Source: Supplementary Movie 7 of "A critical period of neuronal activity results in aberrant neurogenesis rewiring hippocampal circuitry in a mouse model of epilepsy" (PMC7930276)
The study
The authors use retroviruses to label and manipulate adult-born granule cells in the mouse dentate gyrus, and test how the activity of these young neurons relates to their development in a pilocarpine model of epilepsy.

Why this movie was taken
It belongs to a slice experiment on the inhibitory designer receptor hM4Di, activated by the drug CNO. Female C57bl/6 mice received retroviral GCaMP6f and hM4Di-mCherry, then pilocarpine; about 2 weeks later, 250 µm horizontal hippocampal slices were imaged live by widefield microscopy at room temperature. Green is GCaMP6f (brighter when calcium rises); the mCherry channel is not shown. The text cites this movie for the baseline period before CNO; no label in the frames confirms this, so the drug condition is slightly unsure. Single panel. The methods give 2 frames per s and a 60 s baseline, but this file has 60 frames and no clock, so its timing is unsure. Scale bar 30 µm.

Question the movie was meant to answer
What is the calcium signal in these young neurons, and how does it behave over time, during this recording period?

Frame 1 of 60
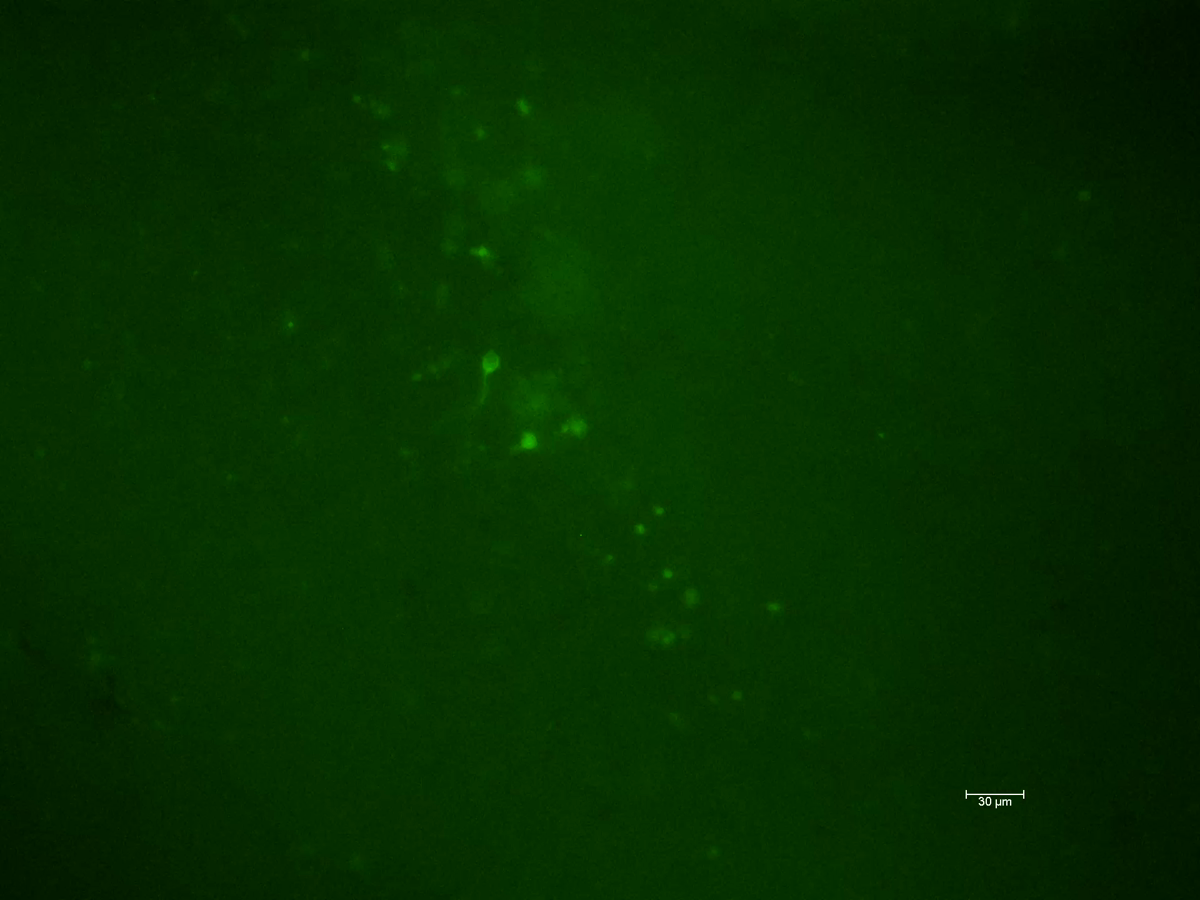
Newborn granule cells, roughly two weeks old, lie scattered along a narrow oblique band, probably the subgranular zone and inner granule cell layer of the dentate gyrus. Retrovirus integrates only into dividing cells, so it tags a sparse cohort born around the injection, while the mature granule cells around them stay unlabelled. The clearest neuron has a soma about 9 µm across and a single slender process, fitting an immature granule cell, though the frame does not settle whether this is the apical dendrite. Its rim outshines its centre, as expected if GCaMP6f is largely kept out of the nucleus.

From other work, GABA can still depolarize neurons this young, and low-threshold calcium channels help turn small depolarizations into calcium entry; after pilocarpine, network excitability may add to this drive. hM4Di, once bound by CNO, couples to Gi/o and should dampen firing and transmitter release. This recording is probably the baseline before that test.

At this moment a few somata are distinctly bright and others faint. That could mean different calcium levels, but also different indicator expression or depth, since widefield blurs deeper cells. Only brightening and dimming of the same soma over time will reveal activity.

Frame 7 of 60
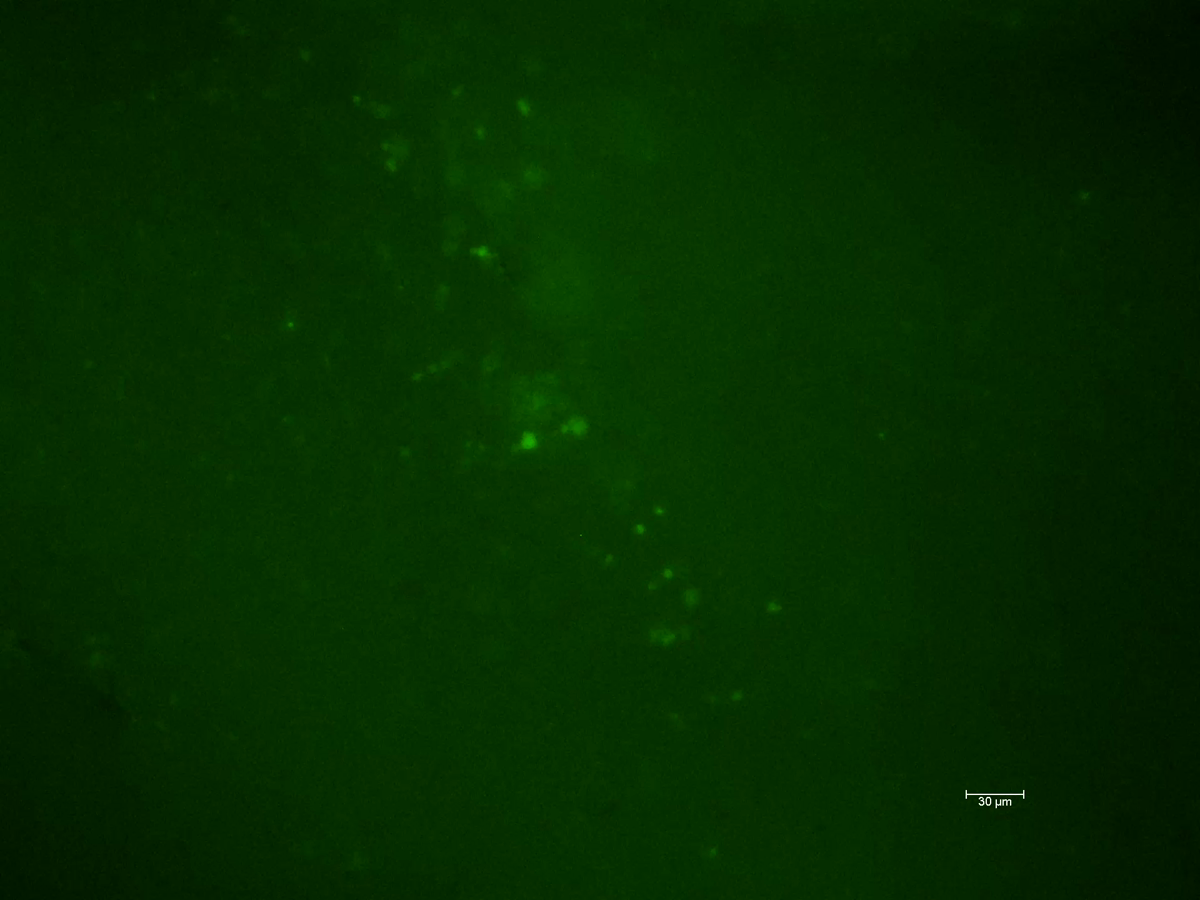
The single-process neuron is coming down from a calcium transient that began before the recording. Its soma and process are bright through frame 2, the process is almost lost by frame 3, and the soma drops sharply then fades more slowly to a faint outline. Its close neighbours show no matching fall, so bleaching or focus drift cannot easily explain the loss. It stood out in frame 1 largely because its calcium was high, and at rest its GCaMP6f is barely visible.

The trigger was not recorded. It was probably a burst of firing or a depolarizing input that opened voltage-gated calcium channels, since soma and process were lit together. Pumps, exchangers and calcium buffers then clear the load, while unbinding from GCaMP6f, slowed at room temperature, adds to the tail. The process may fade first because its high surface-to-volume ratio speeds clearance, or simply because it is dimmer.

A second labelled cell, a faint elongated body nearer the isolated bright soma, brightens weakly at frame 7. This could be a small calcium rise, but it is too faint to be sure on its own. Most bright bodies show no transients here, so their brightness is not evidence of firing; some may be unhealthy cells or autofluorescent debris.

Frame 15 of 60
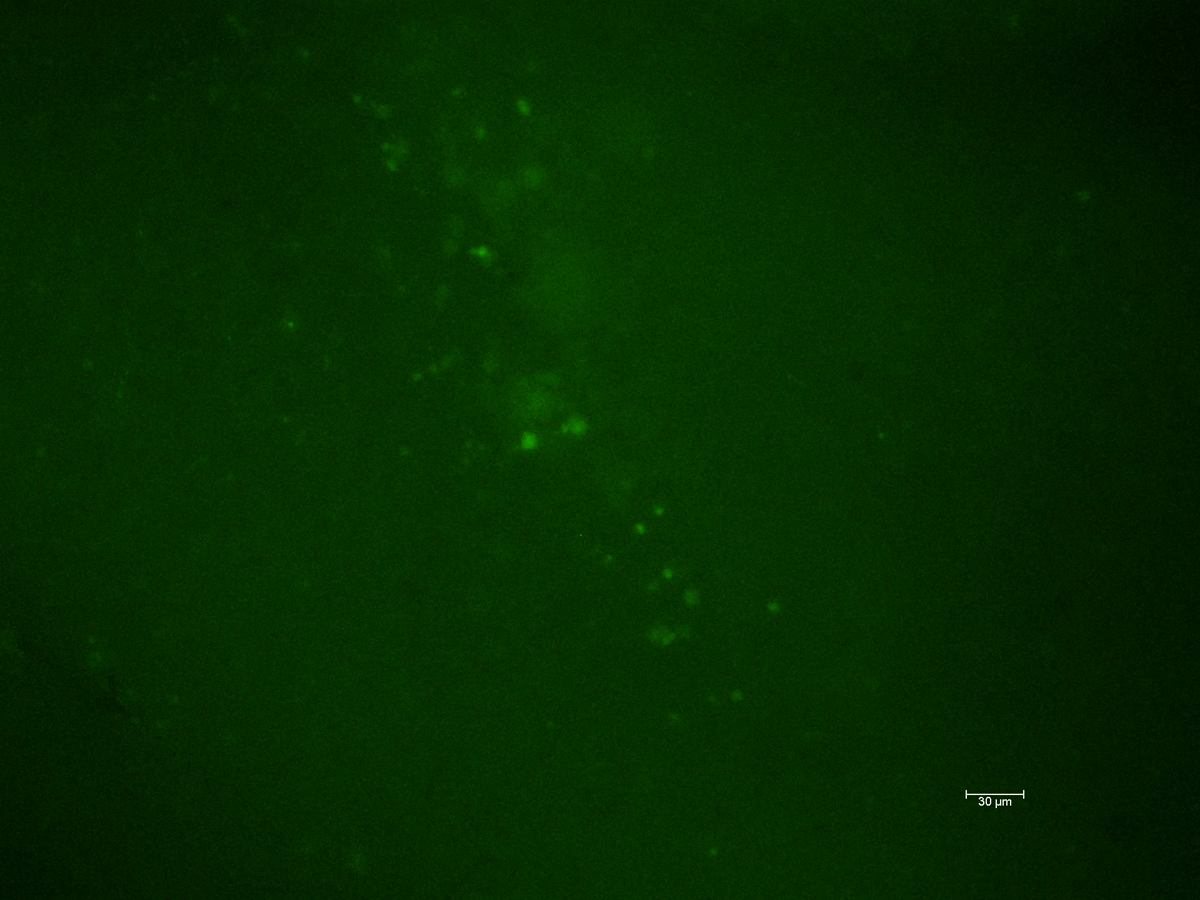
The second labelled cell, the faint elongated one near the isolated bright soma, gives a clear brief calcium transient. It barely shows at frame 13, its whole tapering body is bright at frame 14, and it has largely faded by frame 15, while the other faint bodies around it stay flat. With the weaker rise at frame 7, this makes it probably a live neuron that is active more than once. The small, short signal fits one or a few spikes or a brief GABA depolarization.

The single-process neuron stays at rest and does not join in. Activity is therefore sparse and cell by cell, with no sign of a synchronous network burst of the kind epileptic tissue can produce. Silence in GCaMP6f does not prove silence in voltage, since subthreshold inputs and isolated spikes may go undetected in widefield. The quiet cannot be credited to hM4Di, because CNO has probably not been added.

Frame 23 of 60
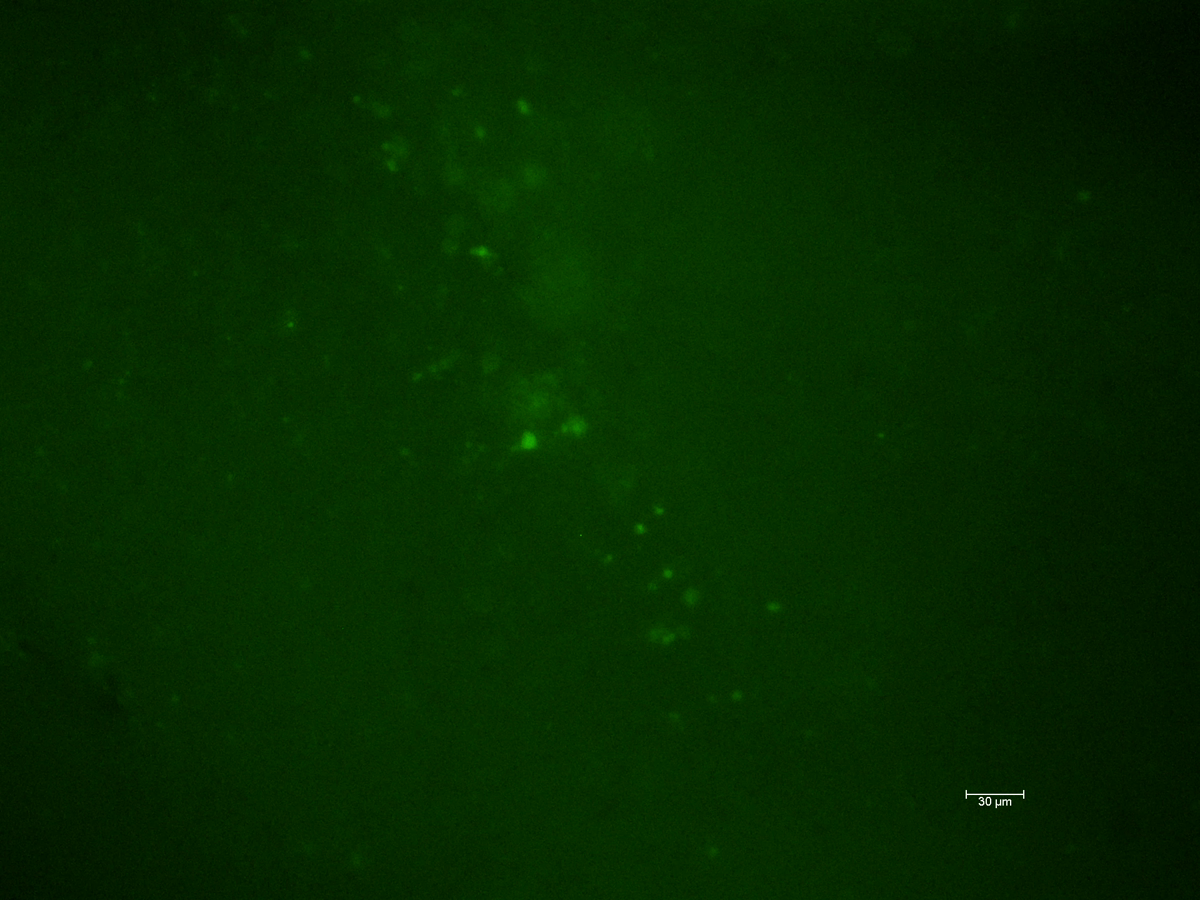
The single-process granule cell fires off a fresh calcium transient. Its faint soma brightens at frame 16 and a thin process lights up with it; both peak at frame 17, with the soma at more than four times its resting signal. The process is lost by frame 18 while the soma still glows, then the soma fades to near its resting outline by frames 20–23. Its place, single process and decay order identify it as the neuron whose earlier transient was caught in decay, so this cell is active repeatedly.

The two-frame rise and slower fall fit a brief burst of spikes or a strong depolarization opening voltage-gated calcium channels, followed by clearance. Calcium release from internal stores could contribute. No labelled neighbour rises with it, which favours a cell-specific input or intrinsic excitability over a network-wide discharge.

The brightest soma nearby behaves differently: it dims by roughly a fifth by frame 18 and climbs back by frame 22, and its short process weakens and returns with it, while an equally close bright body stays level. A cell-specific change shared by soma and process suggests a live neuron whose already high calcium wavers, rather than inert debris.

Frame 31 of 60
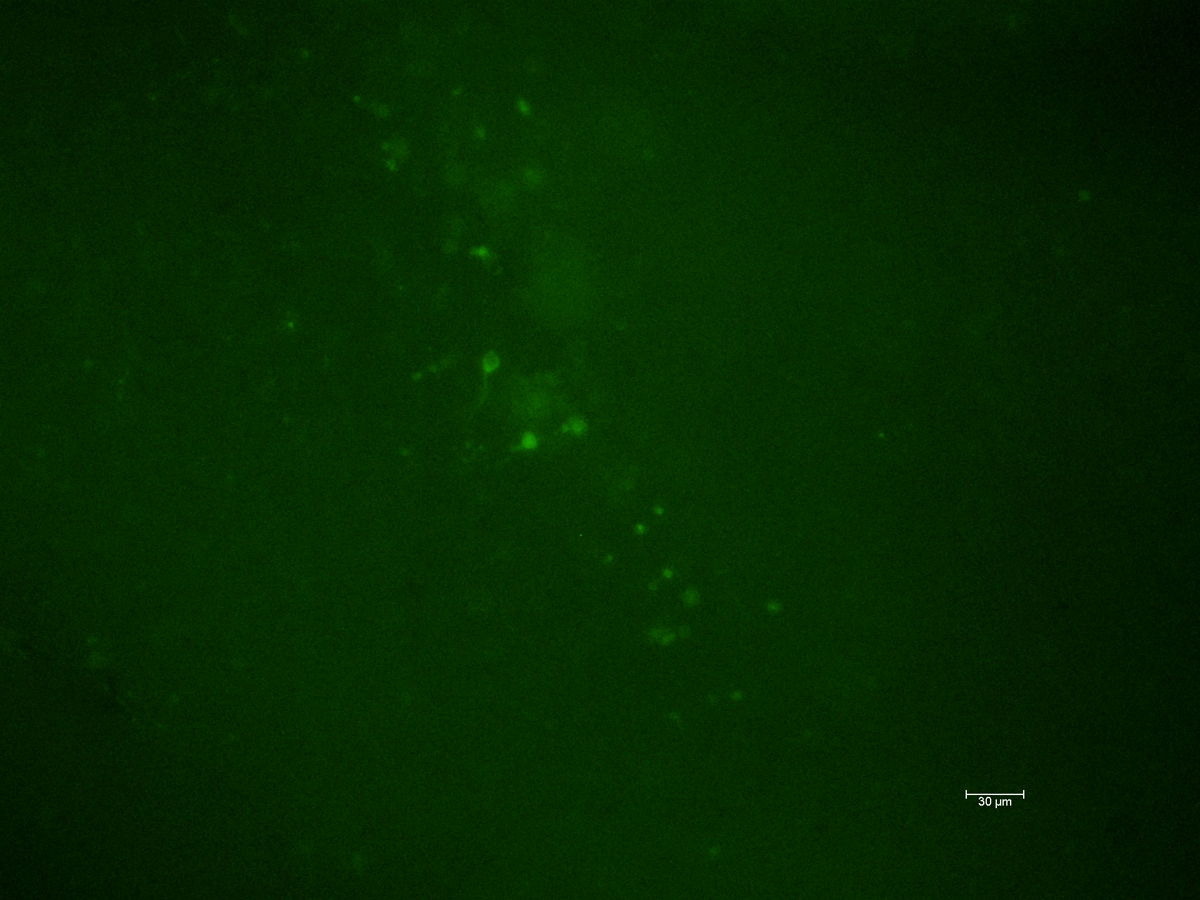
The same single-process granule cell launches its third calcium transient, caught on the way up. It rests as a faint outline through frame 29, soma and process are both visible at frame 30, and both are brighter still at frame 31, where the soma reaches the height of its previous peak. The rise again takes two frames and again fills soma and process, so the cell seems to repeat a fairly uniform event. Several spikes adding up or a short sustained depolarization would fit, although indicator kinetics and sparse sampling could also stretch the rise.

This onset comes 14 frames after the last, and that one came at least 15 frames after the first. The spacing hints at a slow rhythm, perhaps intrinsic bursting or recurring GABAergic or glutamatergic input, but two intervals cannot establish one.

The elongated cell brightens only weakly, at frame 29, near the limit of what can be trusted. The brightest soma keeps flickering, dipping at frame 26 and rebounding at 27, out of step with the main cell. The other labelled bodies stay level, so each active cell appears to follow its own drive.

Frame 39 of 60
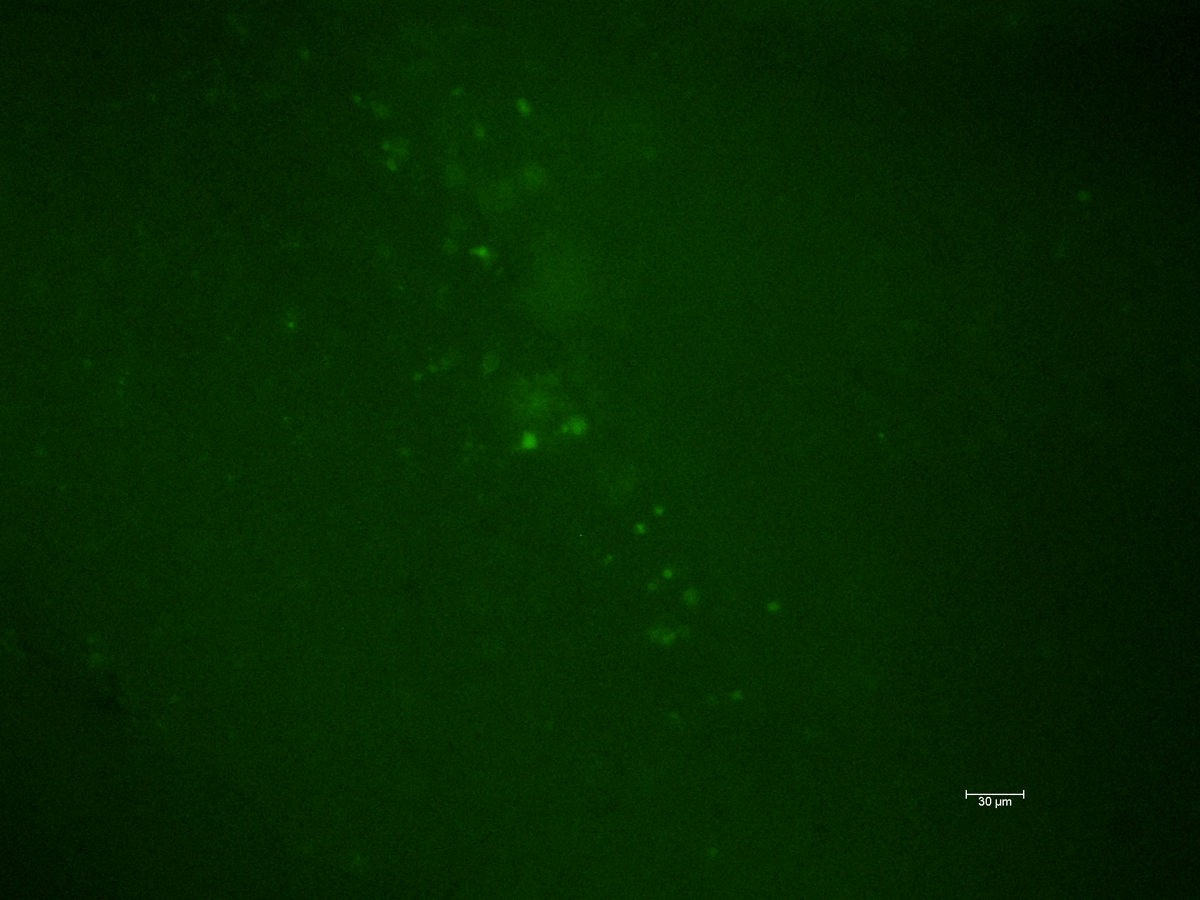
The same newborn granule cell finishes its third calcium transient and produces a fourth almost at once, and the elongated cell fires between the two. The main soma drops sharply and its process is almost lost by frame 32. Its calcium is close to rest by frame 34, then soma and process brighten again at frame 35, more strongly at frame 36, before both fade and leave a faint soma outline by frame 39.

This onset follows the last by only 5 frames, against 14 before, so the slow rhythm suggested earlier now looks unlikely. Irregular or clustered firing fits better, probably driven by variable synaptic input, although intrinsic bursting with variable pauses remains possible. The near-complete fall between events suggests that calcium entry stops and clearance catches up, rather than one prolonged depolarization.

The elongated cell is bright at frame 33 and fades over the next frames, about as strongly as at frame 14. It stays dim at the main cell's peaks, so the two are not synchronous. Both of its clear transients came two frames before an onset in the main cell (16 and 35). That could reflect a shared, delayed drive, but two cases may easily be chance. The other labelled cells show no transient, so a general discharge among them is still absent.

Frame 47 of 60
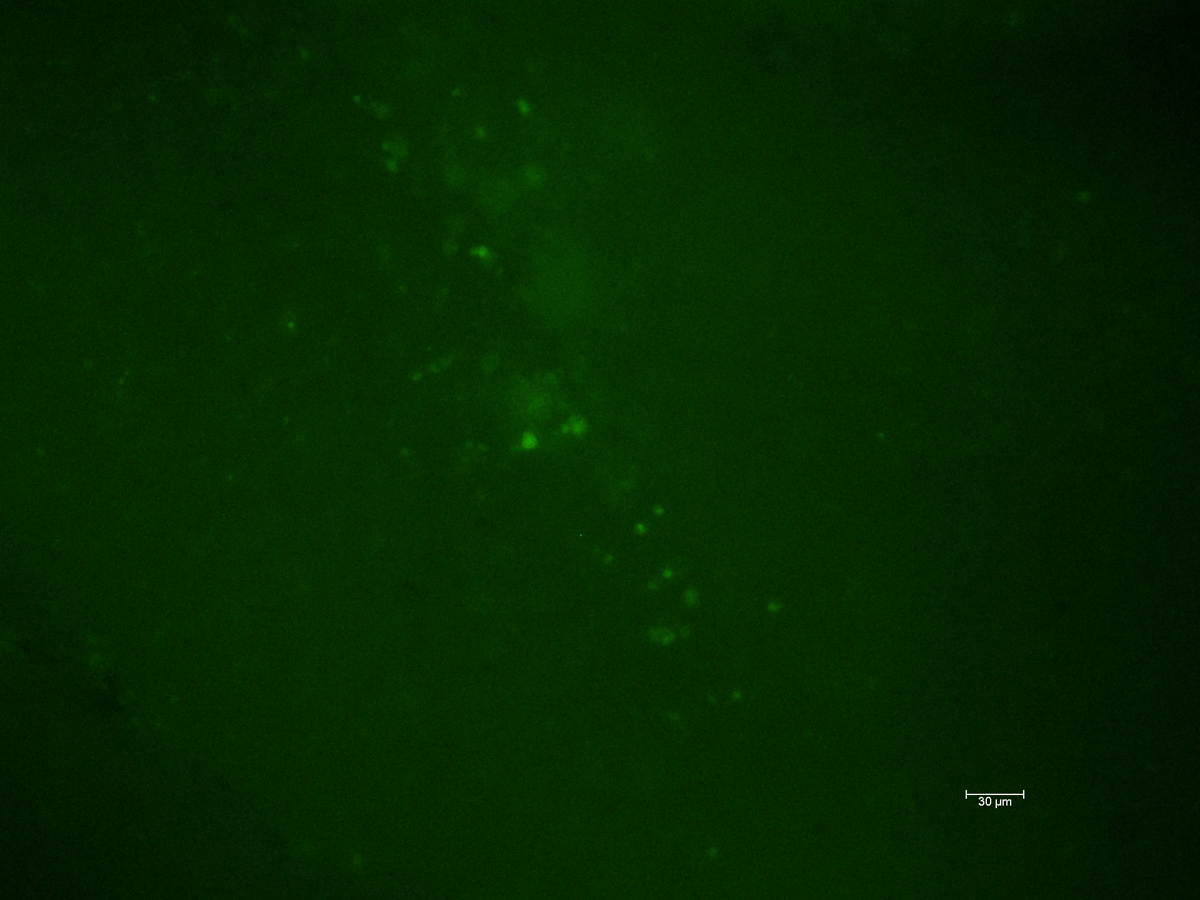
The repeatedly active granule cell falls silent after its fourth transient. Its soma is back near its resting outline by about frame 41 and simply stays there through frame 47, and its process does not light up again. Clearance is therefore complete within about five or six frames of the peak, leaving no sign of lasting calcium build-up from the paired events.

At least 12 frames have now passed since its last onset, after a gap of only 5, which further supports irregular, clustered activity over a steady rhythm. The pause could mean that synaptic drive has lapsed, or that calcium-activated potassium channels are holding the cell down after paired bursts; the movie cannot separate these. Spontaneous pauses like this also mean that a short silence after CNO would not by itself prove hM4Di inhibition.

The elongated cell brightens faintly at frame 41, perhaps a small calcium rise, with no answering event in the main cell. The brightest soma still wavers, dipping at frame 47, while the other labelled bodies stay quiet.

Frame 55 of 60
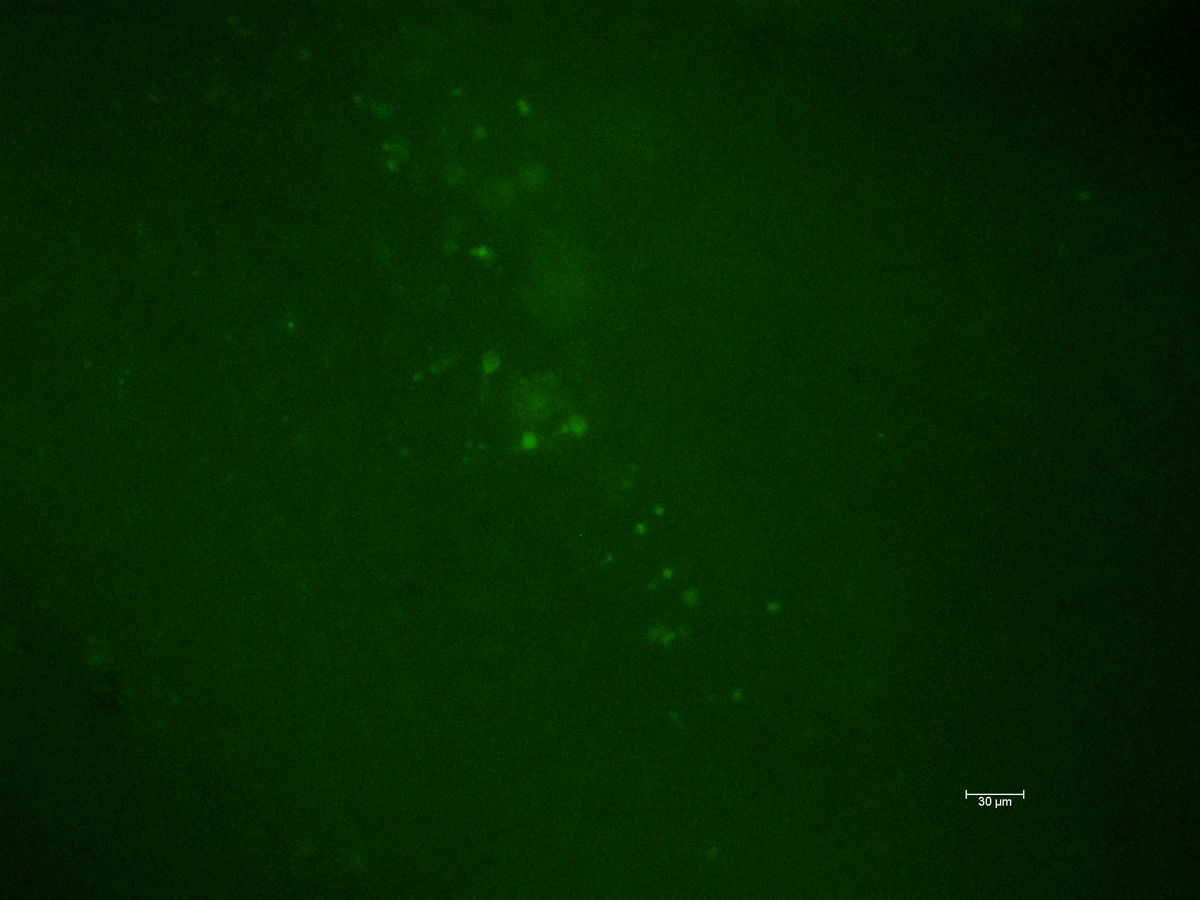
The repeatedly active granule cell breaks its silence with a fifth calcium transient. Its soma sits at its faint resting outline through frame 53, then soma and process are both bright at frame 54. By frame 55 the soma is a little dimmer and the process has lost about half its signal, so the peak has passed. Calcium entry therefore seems brief, as expected from a short burst of spikes or one strong depolarizing input, with clearance now taking over. The rise takes one frame here rather than two, which may only reflect when the frame fell.

The pause of 19 frames between onsets was reversible, so the cell had not become unhealthy or lost its ability to respond. Gaps of 14, then 5, then 19 frames confirm variable timing, though a loose slow rhythm with an occasional doublet cannot be excluded. Fluctuating synaptic drive or recovery from an after-burst potassium current could each have ended the pause.

The elongated cell is silent before and during this onset, which weakens the idea that its transients lead the main cell's. The brightest soma dips at frame 55 and the other labelled bodies stay level, so no shared discharge appears.

